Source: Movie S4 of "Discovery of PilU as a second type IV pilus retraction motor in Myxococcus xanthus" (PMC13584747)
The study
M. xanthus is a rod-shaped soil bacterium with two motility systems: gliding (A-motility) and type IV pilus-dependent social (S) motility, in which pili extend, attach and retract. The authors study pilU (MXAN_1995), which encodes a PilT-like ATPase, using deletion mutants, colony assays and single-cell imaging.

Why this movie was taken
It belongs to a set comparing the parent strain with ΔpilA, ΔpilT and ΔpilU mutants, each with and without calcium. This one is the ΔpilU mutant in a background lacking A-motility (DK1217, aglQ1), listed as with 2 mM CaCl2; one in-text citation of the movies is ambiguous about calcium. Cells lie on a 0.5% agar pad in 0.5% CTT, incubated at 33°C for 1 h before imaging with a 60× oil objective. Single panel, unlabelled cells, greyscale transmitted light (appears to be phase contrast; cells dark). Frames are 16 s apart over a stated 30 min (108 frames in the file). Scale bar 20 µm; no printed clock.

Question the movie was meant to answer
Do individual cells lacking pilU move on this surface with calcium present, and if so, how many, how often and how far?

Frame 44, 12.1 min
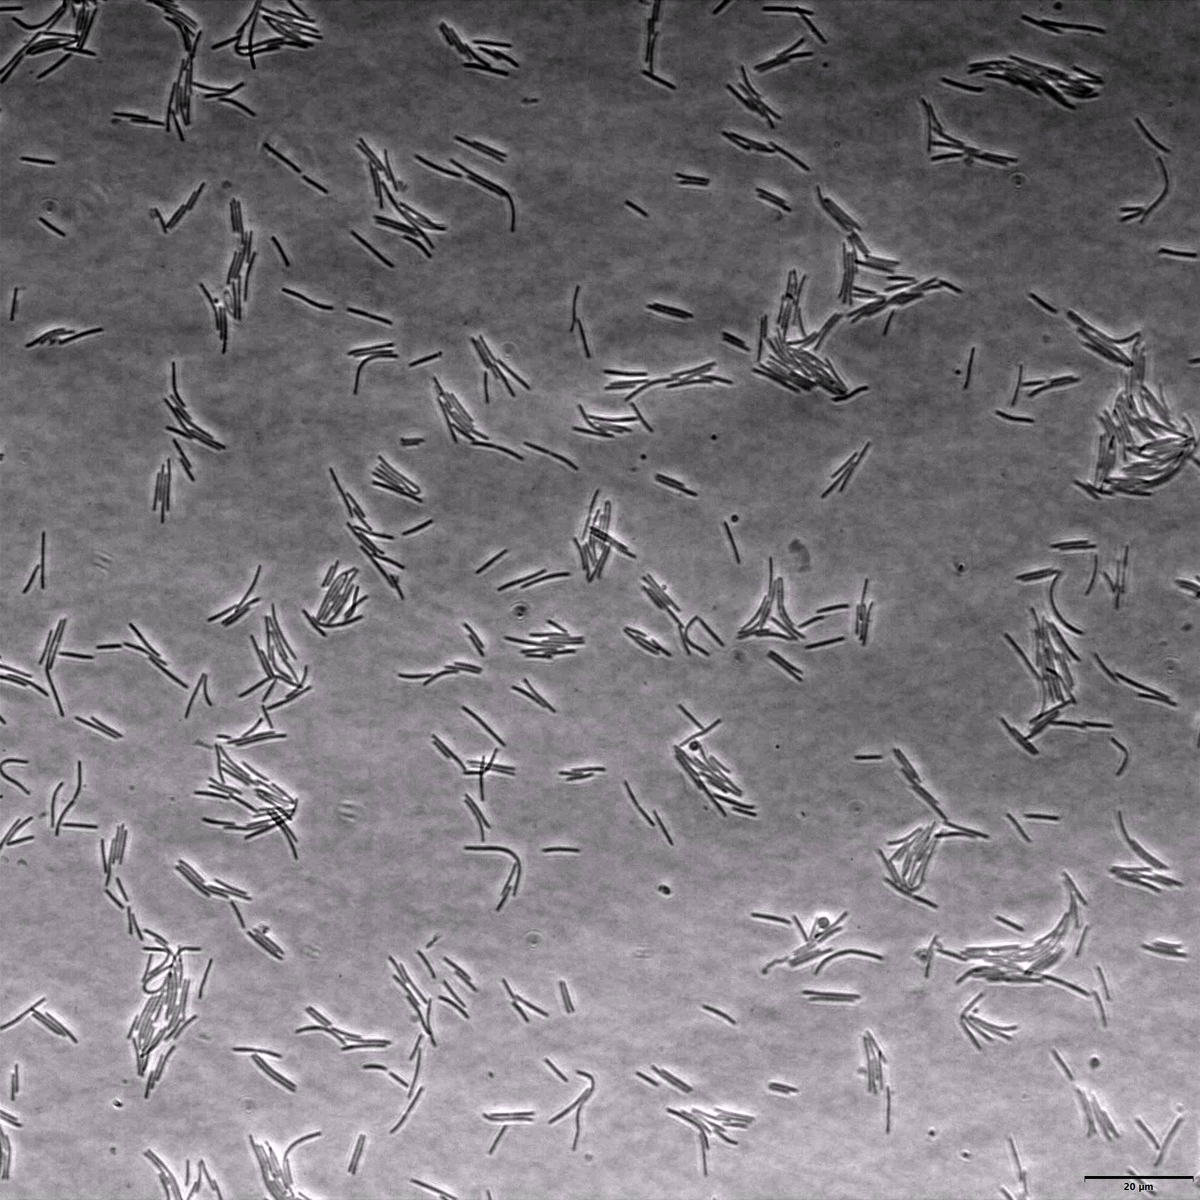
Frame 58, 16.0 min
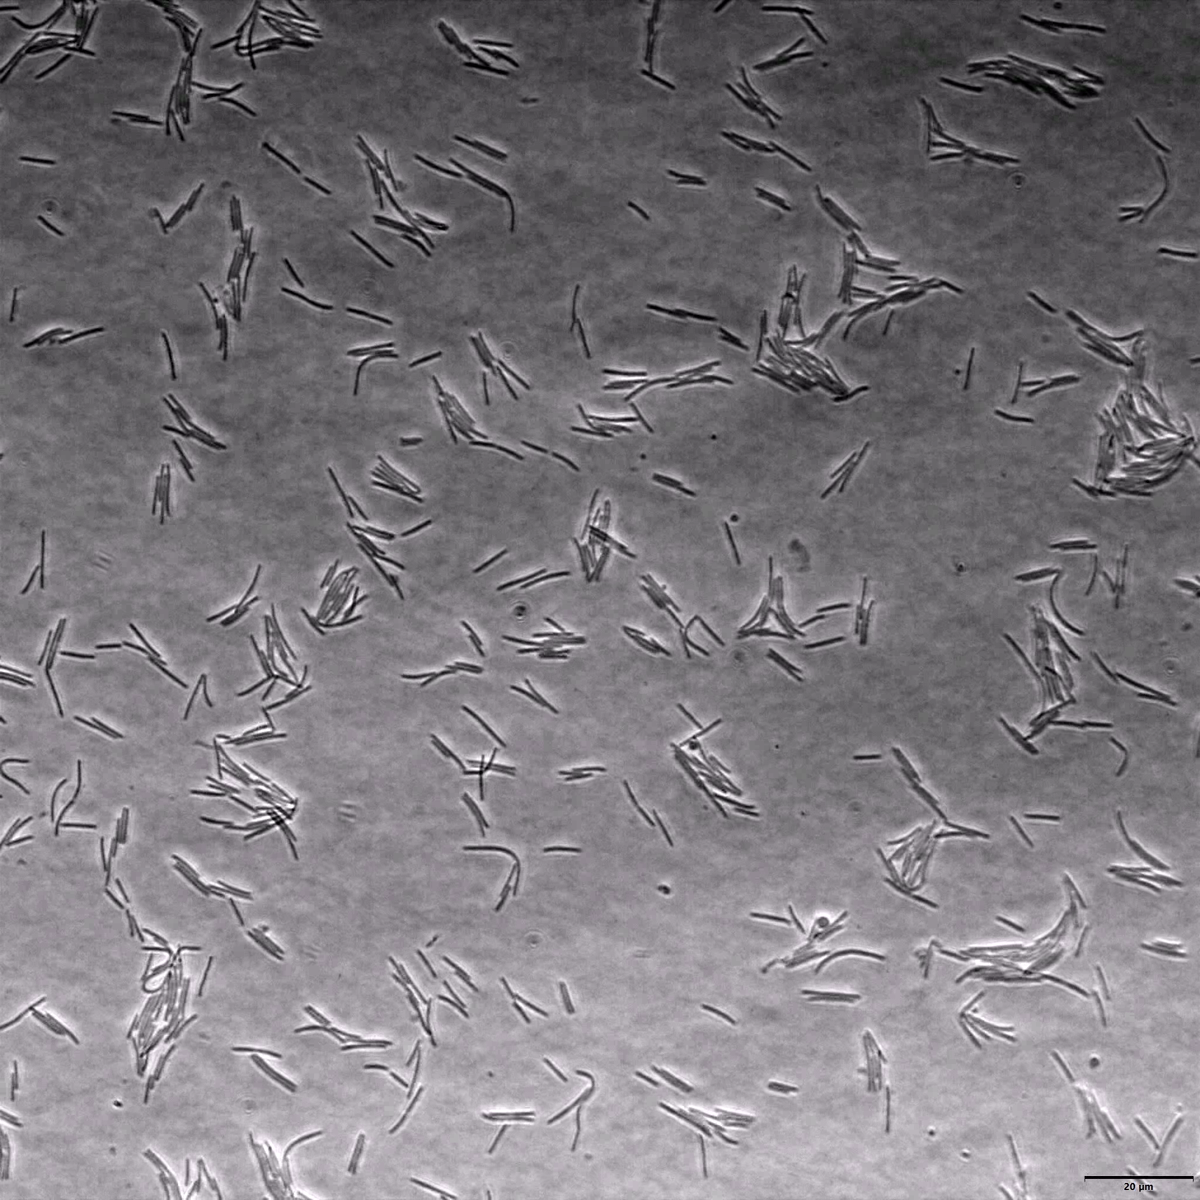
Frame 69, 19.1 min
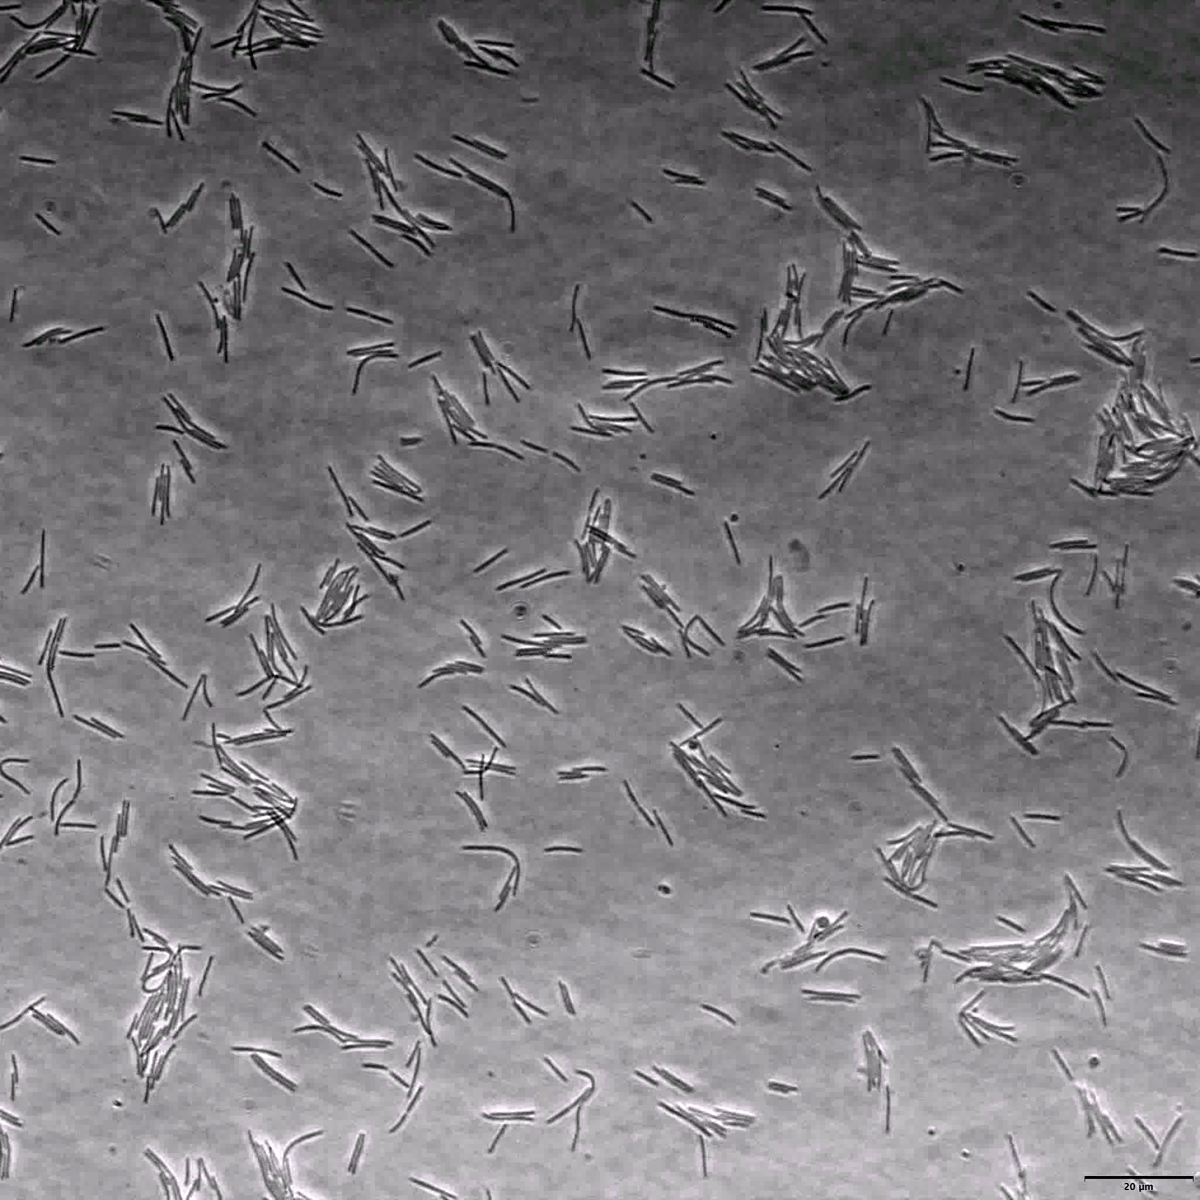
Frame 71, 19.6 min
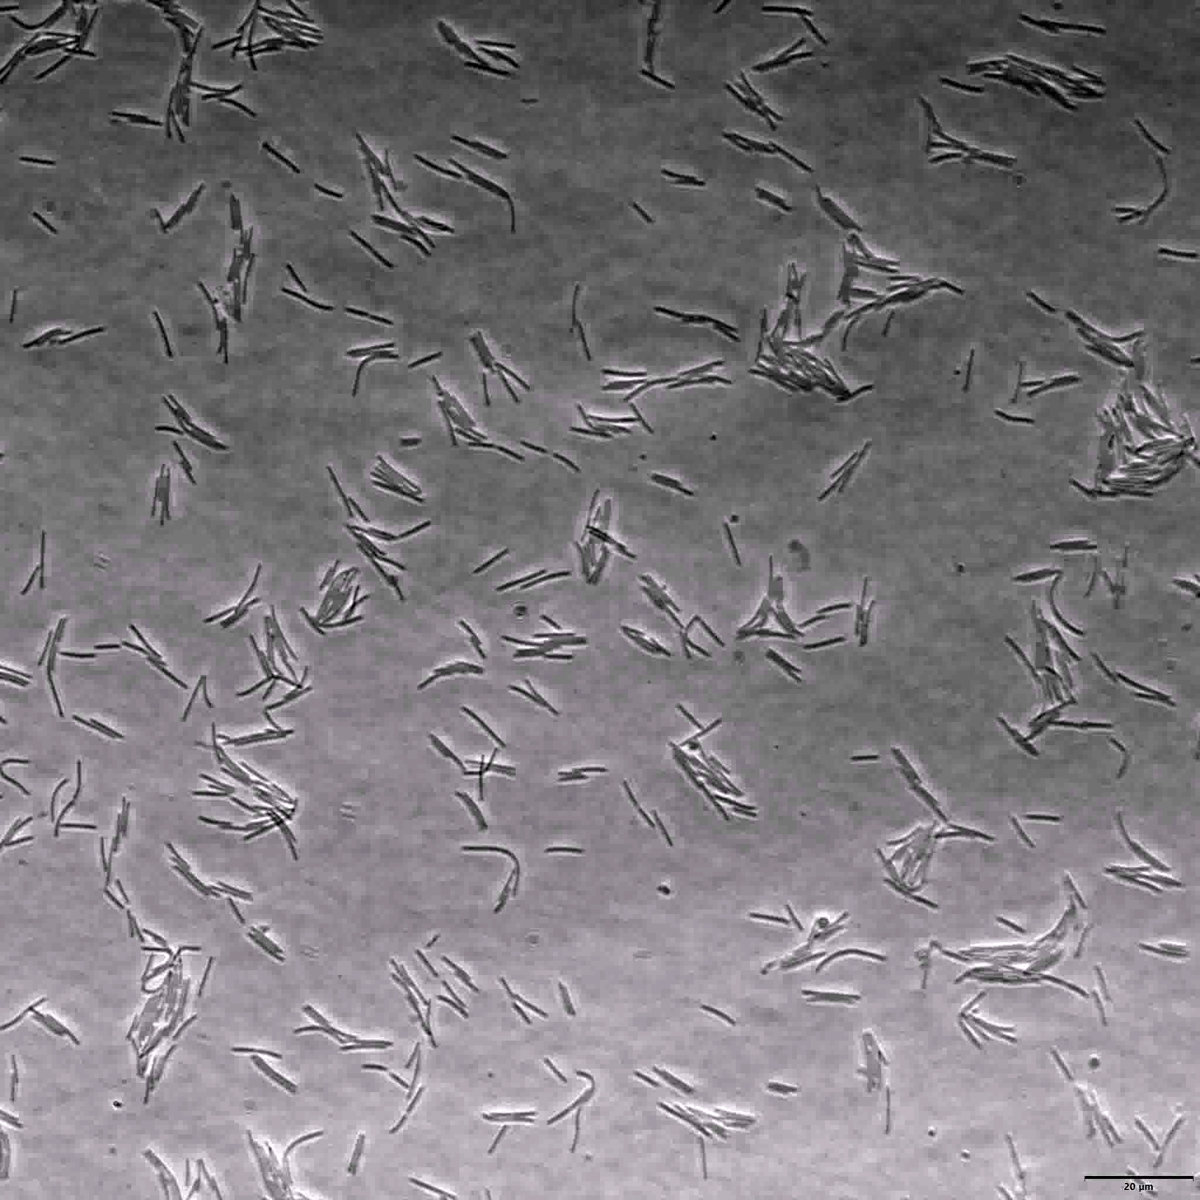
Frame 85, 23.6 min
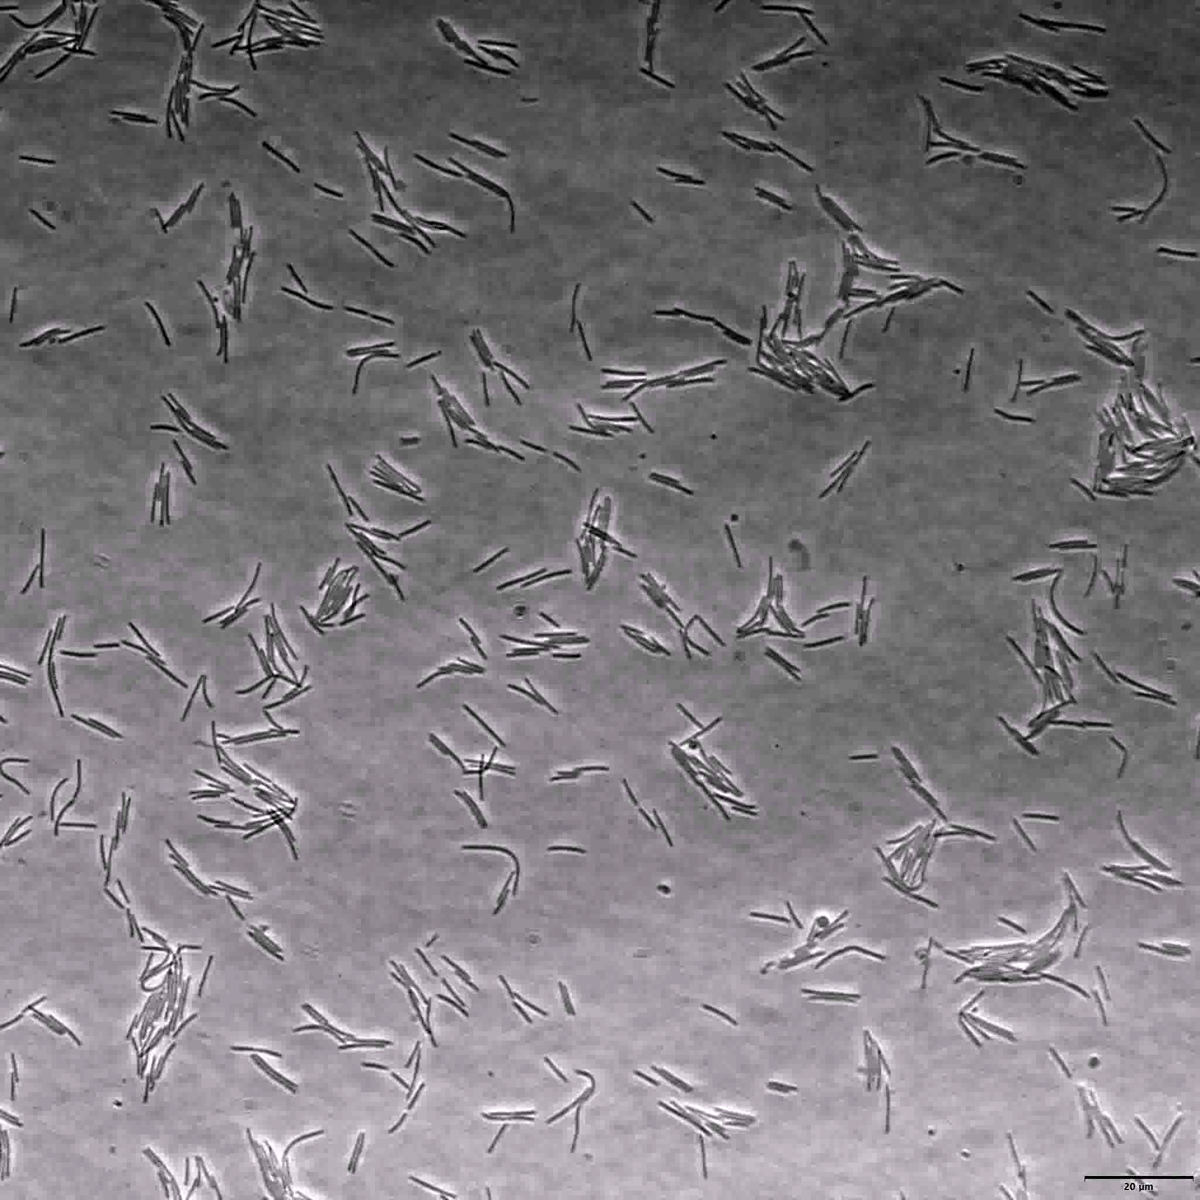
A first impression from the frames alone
Separate ΔpilU groups telescope, meet and form a nearly continuous bridge to the largest raft. Seen: until about 12 min a compact pair and a second small group lie apart beside the raft. From about 12.6 min the pair telescopes to end overlap. Between about 16 and 19 min the second group shifts roughly 4 µm away from the raft, toward the pair. After about 20 min the leading member goes back toward the raft, and by about 25 min an end-to-end chain almost touches it. The group therefore seems to go first to one neighbour, then to the other. Inference: rare pili catching exopolysaccharide on alternating partners could recruit cells to a raft, a slow residual form of S-motility without PilU. Cells overlap, so it is uncertain whether the member that returns is the one that approached. Cohesion or growth could contribute.

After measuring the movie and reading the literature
Mutant bacterial pairs meet, swap partners and part
In one encounter in one movie, four M. xanthus cells lacking the pilus-retraction protein PilU crept together as two pairs, slid past each other, exchanged partners and ended as a chain reaching almost to a larger clump; no movement onto bare agar was found in three movies of mutants lacking pili or the main retraction motor, but how the cells pulled on each other was not tested.

Tests that came out against the reader's explanation, or could not be run, come first. Moves in this movie do not point to the nearest other clump more than control cell ends do (7 of 16 sites against 42%, p = 0.60); without calcium there is a borderline excess (24 of 36 against 45%, p = 0.054). Among 16 movie regions with detected movement I see two joinings and three departures. Labelled pili, altered exopolysaccharide and replicate movies are not available, so direct pilus pulling and guidance by exopolysaccharide remain untested.

The observation itself is confirmed, for one encounter of four cells. The raft-side pair touches the raft in the first frame, then creeps away at about 0.2 µm/min. From about 12 min one cell of the far pair slides out along its partner at about 1.1 µm/min, and the gap between pairs closes from 6.4 to 0.4 µm. After contact the raft-side pair moves together along the newcomer, away from the raft. At about 19 min it splits: one cell returns, with the newcomer beside it, and the other continues the opposite way at about 3 µm/min, passing both far-pair cells and ending about 13 µm from where contact began. The result is a chain ending within about 1 µm of the raft. This is partner exchange by a group that began at the raft, so recruitment to the raft is not shown.

Drift and growth are too small to explain it. Movement onto bare agar was detected 30 times here and 60 times in ΔpilU without calcium, but 0 times in three control movies: two ΔpilA and one ΔpilT. Most artificial 3.3 µm shifts would have been detected in the controls. This supports a need for pili and PilT for crossing bare agar. It does not test sliding inside clumps: two cruder measures gave signals in ΔpilA rafts, one of them as large as in ΔpilU. In ΔpilU without calcium, at one site, cells crossed between rafts in two episodes, once as an end-to-end bridge.

The source paper, the nearest known work, reports rare residual ΔpilU movement and still controls, but no encounters or exchanges in the passages read. The Fig 6 image could not be opened; its legend gives only counts of moving cells. Pilus pulling between M. xanthus cells is otherwise well known. What is new is a single exchange and one crossing site, in a mutant whose residual motility was already reported: a modest, real example. Pole tracking in replicate movies would show whether it is typical.

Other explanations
Growth or daughter separation (about 2%): C moved about 13 µm, about two cell lengths, in minutes, and D reversed.
Drift, focus or compression artefact (about 1%): drift about 2 px; A is still while B moves; the event is continuous over 60+ frames.
Passive cohesion, capillary film or drying (about 12%): can draw nearby groups together. Against: C and D part in opposite directions; three departures in S4; none onto bare agar in the three control movies. For: the slow C+D creep (0.22 µm/min) could be passive, ΔpilA clumps are more compact, and film thickness was not measured.
Residual gliding (about 5%): parent is A-motility deficient; ΔpilA and ΔpilT in that background do not move onto bare agar.
EPS-guided targeting, as a layer on the pilus explanation (about 20%): fits the mutual approach and the S8 crossings; S4 shows no bias and EPS was not varied.

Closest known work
Nearest: PMC13584747 (opened), same movie. Same: rare residual ΔpilU movement with still ΔpilA and ΔpilT. Different: no description of encounters; 'minimal net displacement' fits D but not C (about 13 µm).
PMC3016331 (opened): A-S+ cells move in groups through pili and EPS, leave groups in methylcellulose, and EPS- cells jerk towards chitosan granules within pilus length. Same kind of short-range pilus pulling; PilU present, other medium and targets.
PMC4731782 (opened, passages): single-cell pilus motility and EPS, without neighbours.
PMC2230681, PMC6224386, PMC8132470, PMC6821130, PMC6762196: abstracts only; swarm model, Neisseria pilus forces, PilU as PilT-dependent motor.
Left as new: a four-cell exchange between two groups in ΔpilU+Ca (n = 1), and raft-to-raft crossing in ΔpilU without Ca (one site, two episodes).

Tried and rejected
Measures that did not separate the strains: displaced area per 10 frames was only about twofold different (S4 1.17%, S8 0.90%, S2 0.64%, S6 0.50%, S3 0.46%); a stricter version gave 29 elongated tracks in S4, 39 in S8 but 32 in S2 and 16 in S6, and a larger mean in S2 (0.99%) than in S4 (0.68%). I read these ΔpilA signals as contrast changes within dense rafts, but real internal sliding is not excluded. Before border removal S6 gave 0.451% against 0.413% in S4; its listed tracks lay at the image border, and all vanished when it was excluded. Directional bias: absent in S4, borderline in S8. A check failed; a check did not finish, redone as 14. Parent cell speeds not measured; S5 and S7 not opened (limit of five).

